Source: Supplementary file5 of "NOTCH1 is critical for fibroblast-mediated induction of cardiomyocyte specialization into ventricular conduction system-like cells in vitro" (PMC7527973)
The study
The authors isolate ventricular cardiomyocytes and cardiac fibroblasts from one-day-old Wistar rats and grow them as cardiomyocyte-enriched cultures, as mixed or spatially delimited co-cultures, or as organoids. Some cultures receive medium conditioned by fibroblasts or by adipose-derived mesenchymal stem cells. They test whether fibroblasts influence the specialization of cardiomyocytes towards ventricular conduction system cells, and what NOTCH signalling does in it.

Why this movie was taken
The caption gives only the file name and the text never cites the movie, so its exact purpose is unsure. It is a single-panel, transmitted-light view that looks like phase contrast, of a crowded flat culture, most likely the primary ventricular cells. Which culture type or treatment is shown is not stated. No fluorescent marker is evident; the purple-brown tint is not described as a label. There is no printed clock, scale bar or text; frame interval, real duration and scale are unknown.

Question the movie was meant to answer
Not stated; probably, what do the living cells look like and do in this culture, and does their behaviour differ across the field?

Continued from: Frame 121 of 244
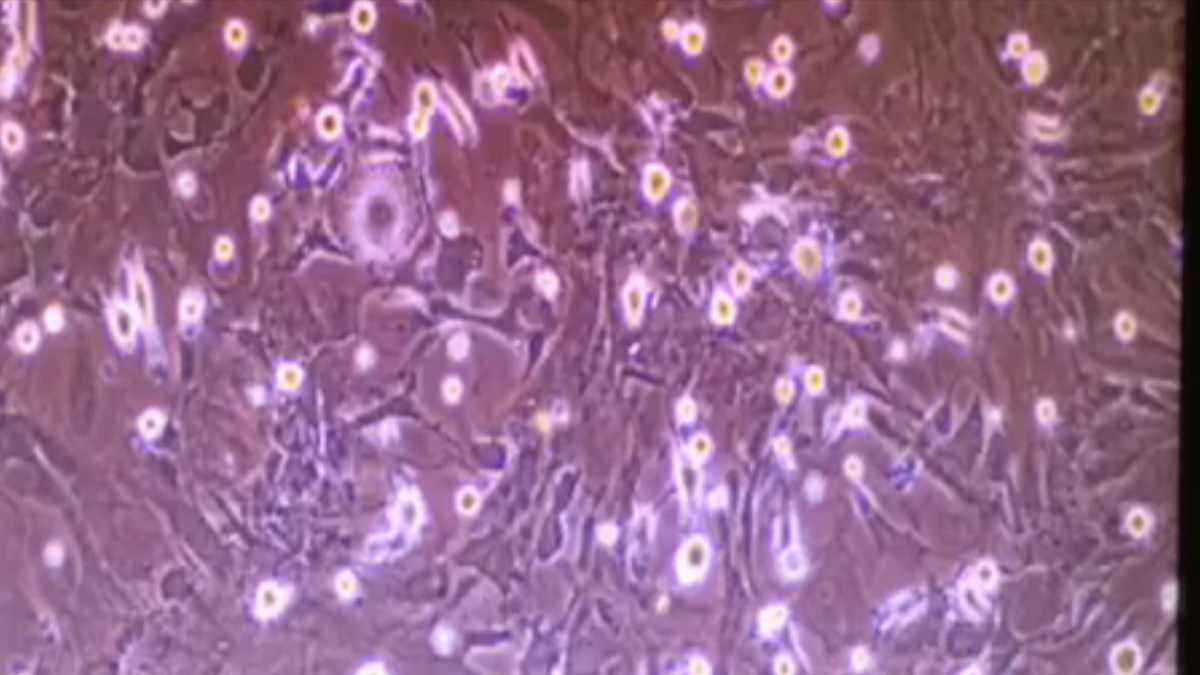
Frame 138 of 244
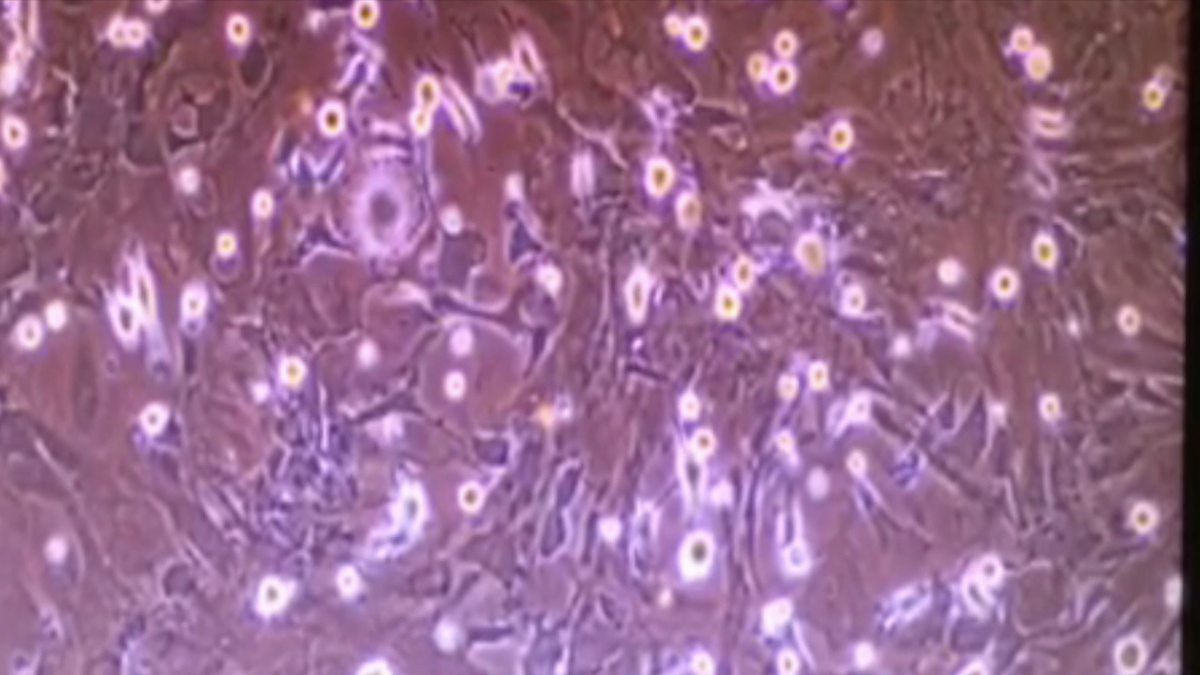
The culture finishes its eighth relaxation and completes most of a ninth beat. The marginal round cell returns outward until about frame 125, rests until 130, is drawn in again at about 131 to 134, and is more than halfway back out at 138. Its return after every pull is what relaxing myofibrils and an elastic layer would give, and rules out simple passive repositioning.

The onset comes about 15 frames after the last one, so the rhythm is holding. The second group keeps step with it. Both groups spend most of each cycle slack, which is when SERCA can refill the sarcoplasmic reticulum for the next release.

The fan of thin cells and the forked spindles elsewhere keep their lengths and contacts while the layer and the edge of the view shift together.

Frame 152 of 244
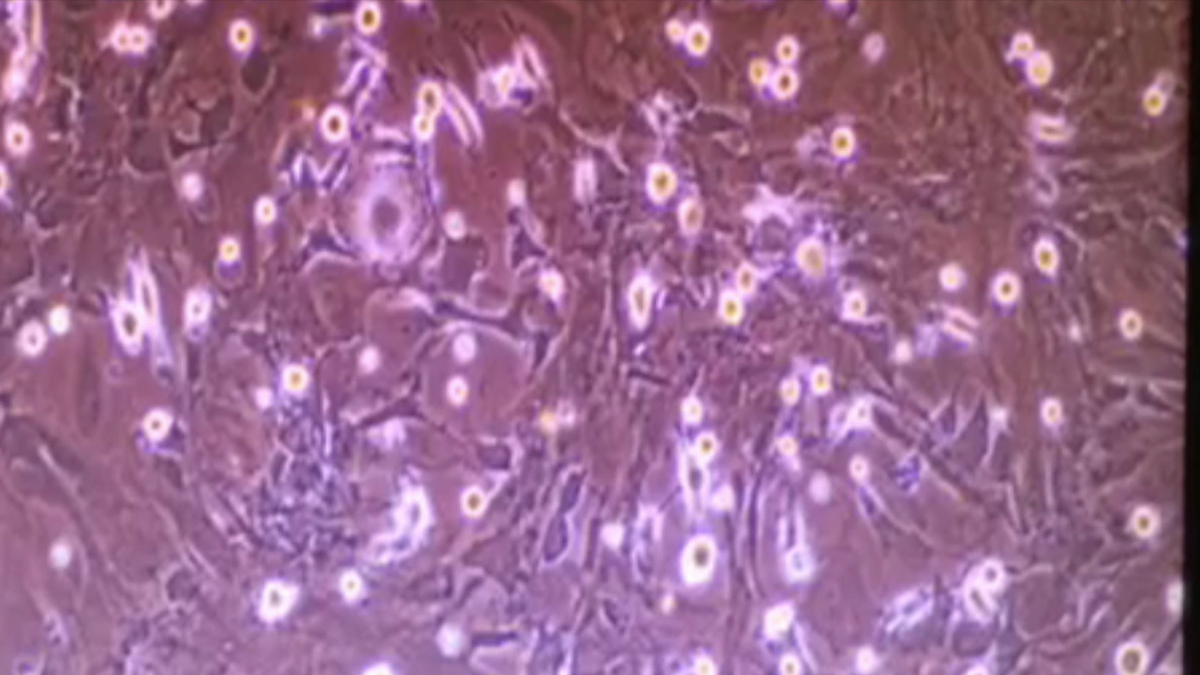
The tenth beat begins. The dense clump finishes relaxing by about frame 144, its marginal round cell begins to edge inward at 146, steps quickly at 148, and is still drawn in at 152. The onset is about 17 frames after the last, within the small spread of earlier intervals, so the step is the next beat of a regular series and not an isolated tug.

The second group contracts in the same frame. Round cells lying on it move inward from several sides toward the same patch, as passengers on a shortening sheet would. Calcium-activated myofibrils are the likely source of both pulls, and a shared depolarization the likely reason for their timing.

The fan of thin cells, the forked spindles and the refractile pairs away from these groups keep their lengths and contacts.

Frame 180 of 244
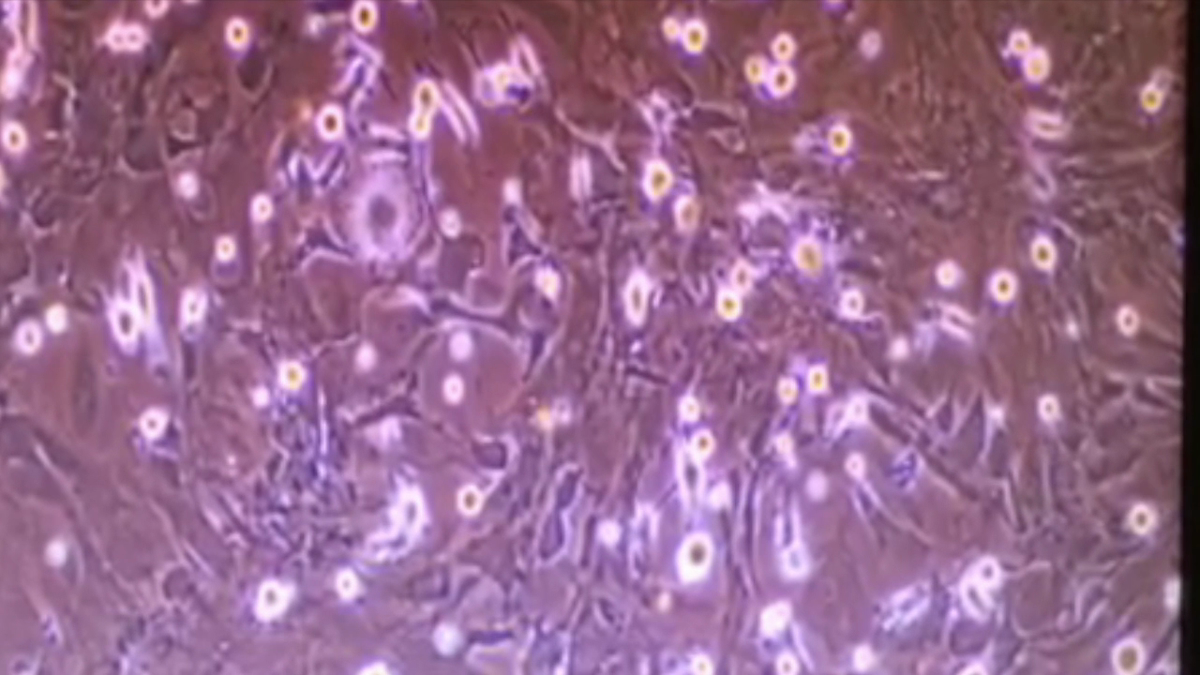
The culture relaxes, beats an eleventh time and starts a twelfth. The marginal round cell is released from about frame 153 and rests outward from 156 to 162; the clump pulls it in at 163, holds to about 167 and lets it out by 172. It rests until 177 and is being drawn in again from 178 to 180. Onsets 15 to 16 frames apart, about two per second at ordinary video speed, fit spontaneous neonatal rat cultures, which in one study averaged 129 beats per minute (PMC3440323).

The second group follows each pull and release. There, one loosely held round cell also moves steadily: it has closed about a quarter of the distance to its round neighbour since the movie began. Repeated twitching of the layer may be nudging it along, though flow in the medium could do so as well.

The fan of thin cells and its forked neighbours keep their lengths and contacts.

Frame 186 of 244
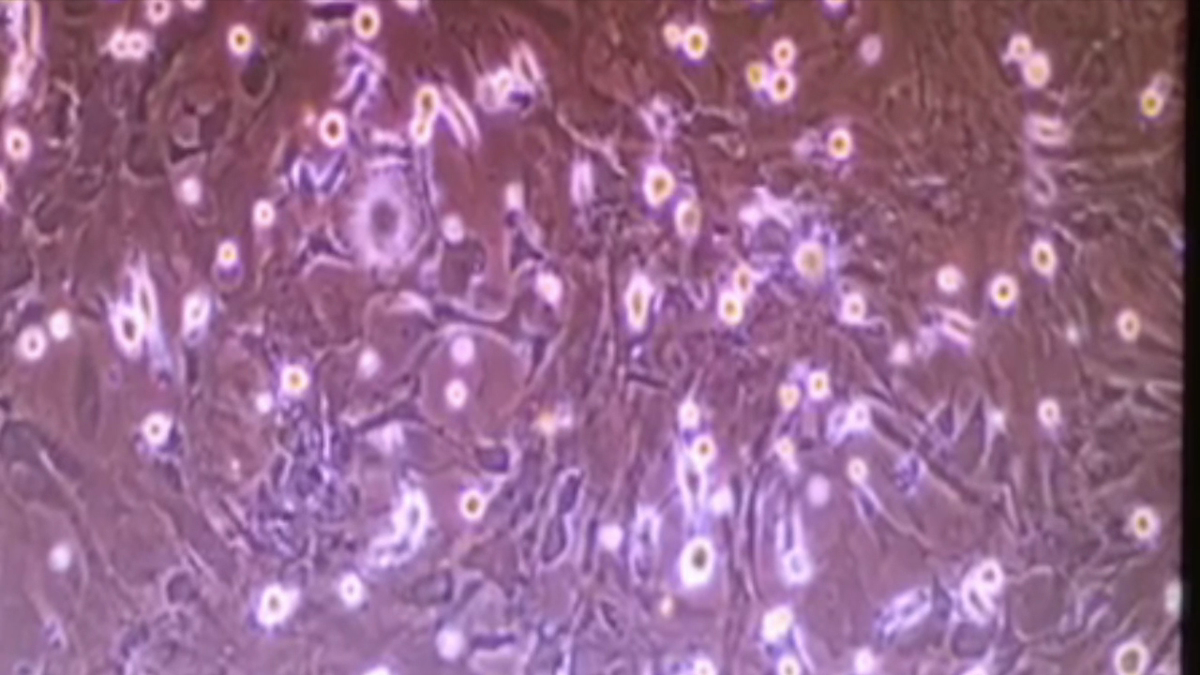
The twelfth beat peaks and falls away. The round cell beside the dense clump reaches its inward limit at about frames 181 and 182, then slides back, with more than half the return complete by 186. This short interval catches the turn from contraction to relaxation, when calcium is leaving troponin faster than it is released.

The peak comes about 16 frames after the previous one, as the rhythm predicts, so pacing is holding. The second group loosens together with the clump, again with no visible lag between them.

The forked spindles and the refractile pairs away from the active groups keep their lengths and contacts, so the tension they receive is too small to deform them noticeably.

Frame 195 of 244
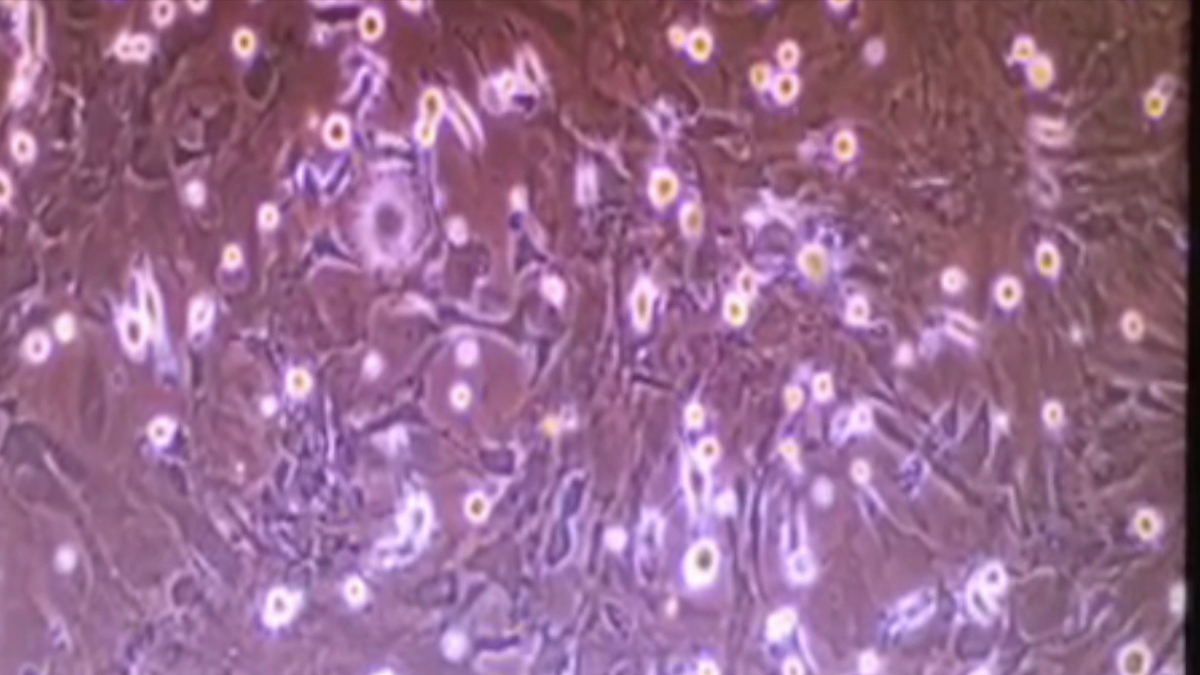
The culture rests between beats, then starts the thirteenth. The round cell beside the dense clump completes its outward return by about frame 189, stays there to 194, and begins to move inward at 195 as the clump shortens. The quiet stretch is therefore diastole rather than loss of activity: cross-bridges are disengaged, cytosolic calcium is presumably low, and pacemaker currents are carrying some cells back to threshold.

The second group is slack over the same frames and begins to tighten at about the same time.

The fan of thin cells and the long spindle beneath it keep their angles, lengths and contacts at rest and at the new onset alike. They may be fibroblasts, or myocytes shortening too little to show; only a calcium or sarcomere marker would separate these.

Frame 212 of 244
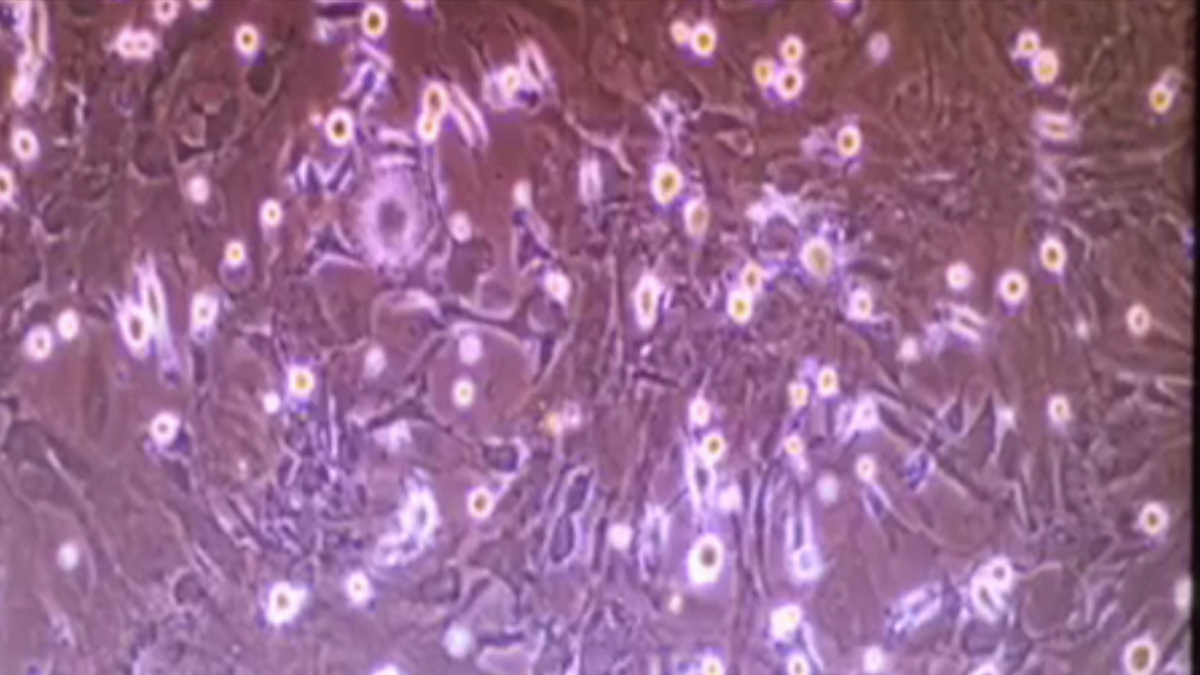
The culture completes its thirteenth beat and starts the fourteenth. The dense clump holds its marginal round cell inward from about frame 196 to 200, releases it by 205, and rests to 210. At 211 the clump snaps short again, and the cell is drawn in at 212. The onsets are about 15 frames apart, so the series remains regular.

The pull arrives within a frame or two but the release takes four or five, the asymmetry expected when calcium is released abruptly from the sarcoplasmic reticulum and pumped back more gradually. The second group keeps the same timing.

The fan of thin cells and the long spindle beneath it keep their angles and contacts. The darker knot on that spindle looks crisper at 212, but so do its surroundings; this is not contraction.

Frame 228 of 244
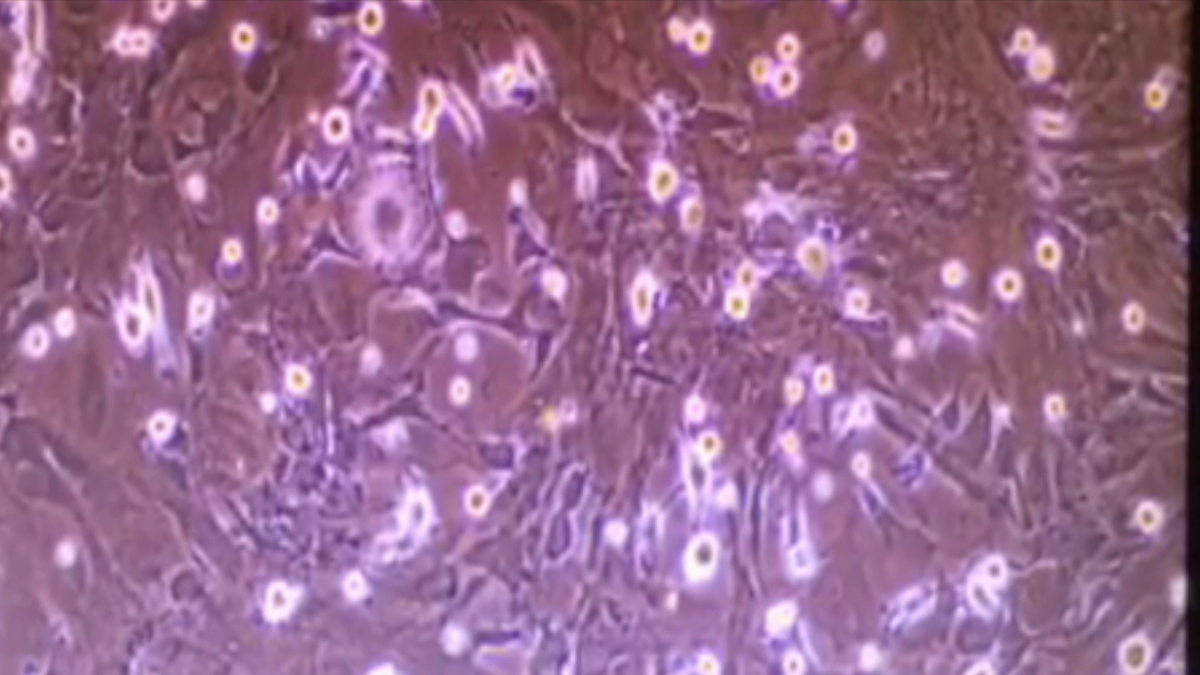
The fourteenth beat ends and the fifteenth begins. The dense clump holds its marginal round cell inward until about frame 216, lets it return by about 222, and after a short rest pulls it in again: slightly at 225 to 227, then firmly at 228. The full return within some six frames, about 0.2 s at ordinary video speed, is what calcium removal by SERCA and sodium-calcium exchange would allow.

The second group relaxes and tightens again with the clump, so the two patches still share their timing after many beats.

The fan of thin cells and the long spindle beneath it keep their angles and contacts. Stripes across the knot on that spindle come and go with image sharpness and look coarse relative to the cells around it, so they are not evidence of sarcomeres. The regular shortening, not the texture, marks where myocytes lie.

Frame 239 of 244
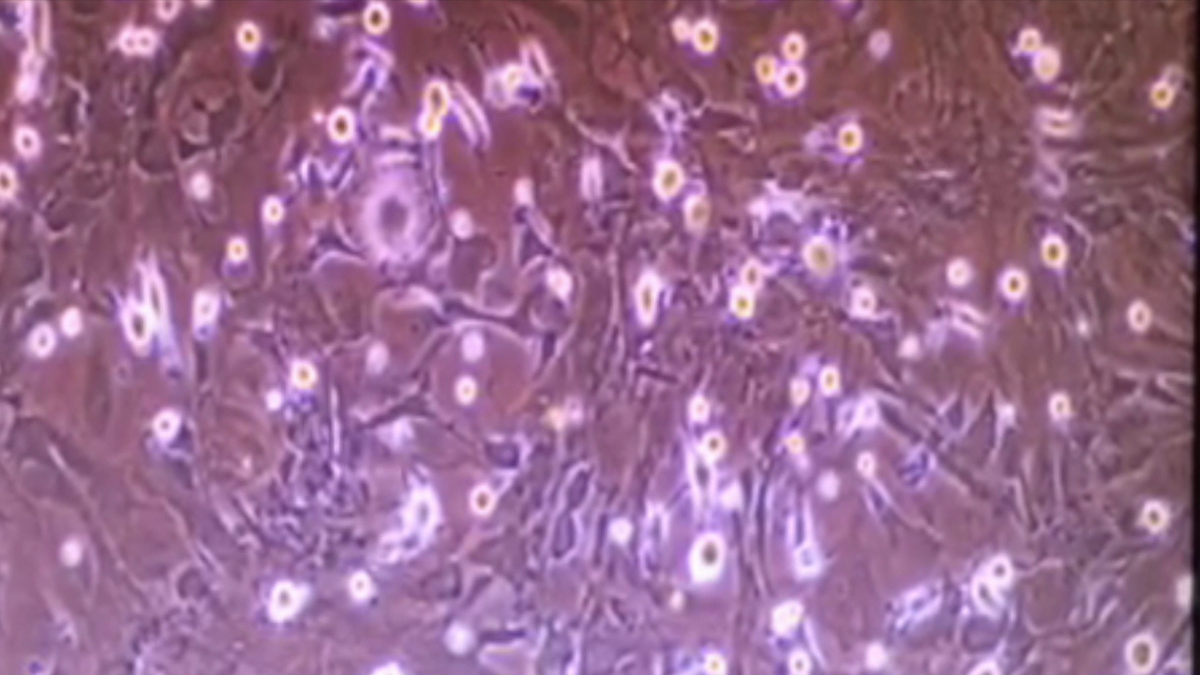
The fifteenth beat runs to completion. The dense clump is fully shortened at about frames 229 to 231, is halfway relaxed by 233 to 234, and is slack by 238 and 239, when its marginal round cell is back at its outer, resting position. Cells on the opposite side of the clump move away at the same time, so the clump itself is lengthening as its cross-bridges detach.

The second group relaxes with it. Because the passenger returns to nearly the same resting place after each pull, the clump behaves as an elastic, attached patch of myocytes; it is not contracting permanently or detaching.

The fan of thin cells and the long spindle keep their lengths, angles and contacts, so little mechanical response reaches them.

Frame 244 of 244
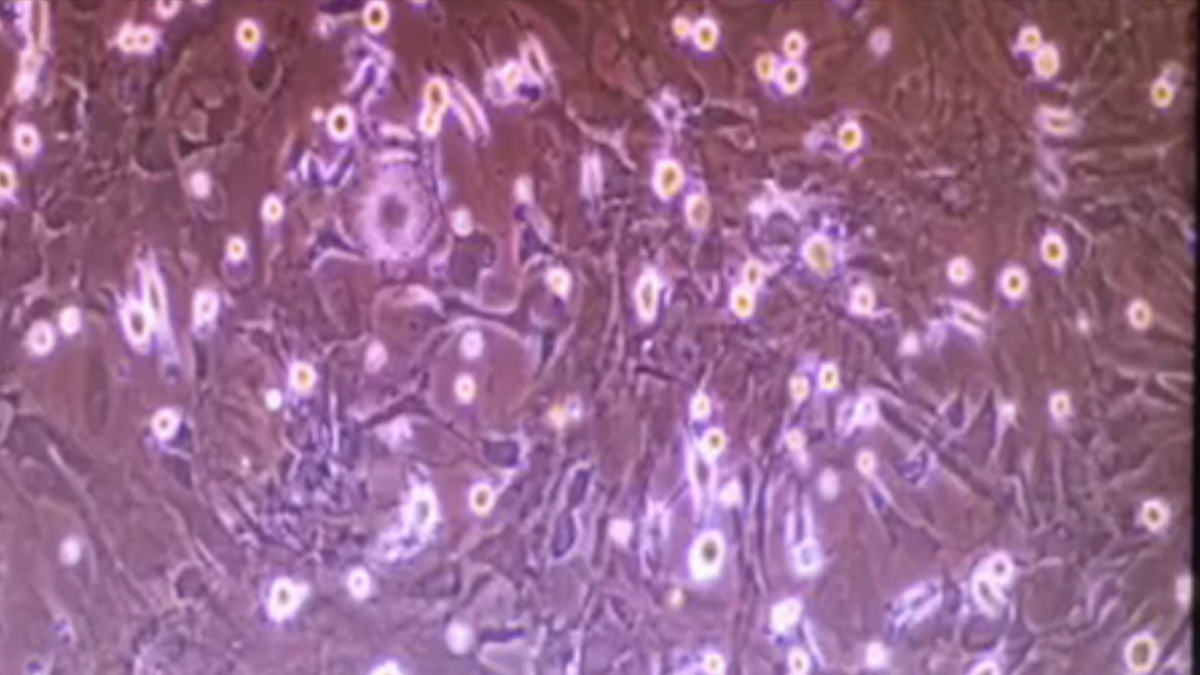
The sixteenth beat begins as the movie ends. The clump rests to frame 242, then snaps short at 243 and is close to fully contracted at 244, drawing its marginal round cell inward; the second group tightens in the same frame. The release of this last beat is not recorded.

Over the whole movie, the culture beats regularly, about every 16 frames with intervals of about 15 to 18, or nearly two per second at ordinary video speed. Two patches, the clump and the layer around the refractile round cells, contract strongly and in step, while the fan of thin cells and the long spindle barely move. This is what coupled islands of spontaneously active myocytes among non-contractile or weakly contractile cells would look like. Which cells lead, whether any have turned toward conduction-system identity, and whether NOTCH matters cannot be judged without markers or electrical recording.

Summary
Neonatal ventricular cells form a crowded layer of flat cells, spindles and branching processes, with many round cells resting on it. The layer beats. Over frames 1 to 244 (about 8 s at ordinary video speed) it begins 16 contractions, one about every 16 frames, with intervals of about 15 to 18 frames. At 30 frames per second that is about 1.9 per second, close to the 129 beats per minute reported for another neonatal rat culture (PMC3440323).

Two patches do most of the pulling. The dense clump of narrow cells shortens by about 3% and draws the round cell at its margin inward by about a sixth of that cell's diameter. A second patch, around refractile round cells, moves about half as far. Both pull quickly, hold for about six frames and relax more slowly, in step to within about a frame. Calcium release and reuptake in coupled myocytes would produce this, but calcium and voltage are not shown.

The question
The movie answers much of it. The living culture is a mixed-shape layer that beats rhythmically (compare relaxed frame 34 with contracted frame 40, or 194 with 198). Behaviour differs across the field: the clump and the second patch contract, while the fan of thin cells, the long spindle and the large round body barely move. The quiet cells may be fibroblasts or weakly contracting myocytes. The movie shows no resolvable wave between patches, and cannot identify conduction cells or say anything about NOTCH. The paper's two companion movies also beat, about every 8 to 9 frames, the second with a closing still labelled "Cardio". This culture therefore beats about half as often per frame, but frame rates and culture conditions are not stated, so the difference cannot be assigned to fibroblasts or medium.

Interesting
1. Two separated patches stay in step for all 16 beats. I am confident of the timing, not the link. Coupled myocytes hidden in the layer, or fibroblasts relaying current, could do it; fibroblast inserts up to 300 µm carried activation passively in other cultures (PMC12909674). Voltage imaging with a connexin blocker or a cut between the patches would tell.

2. Small spots elsewhere also twitch in time with the beat, including one between the patches and a round cell beyond the fan, at about a quarter of the marginal cell's movement. They may be weak myocytes or cells tugged passively through the layer; I am unsure. Calcium imaging with troponin and vimentin labelling would separate these.

3. One round cell within the second patch closes about 30% of the distance to its round neighbour, mostly before frame 195, while the patch keeps beating. I am sure of the movement, not its cause. Repeated twitching may ratchet a loosely attached cell along, or medium may flow. Blebbistatin, which stops contraction, should halt the first and not the second.

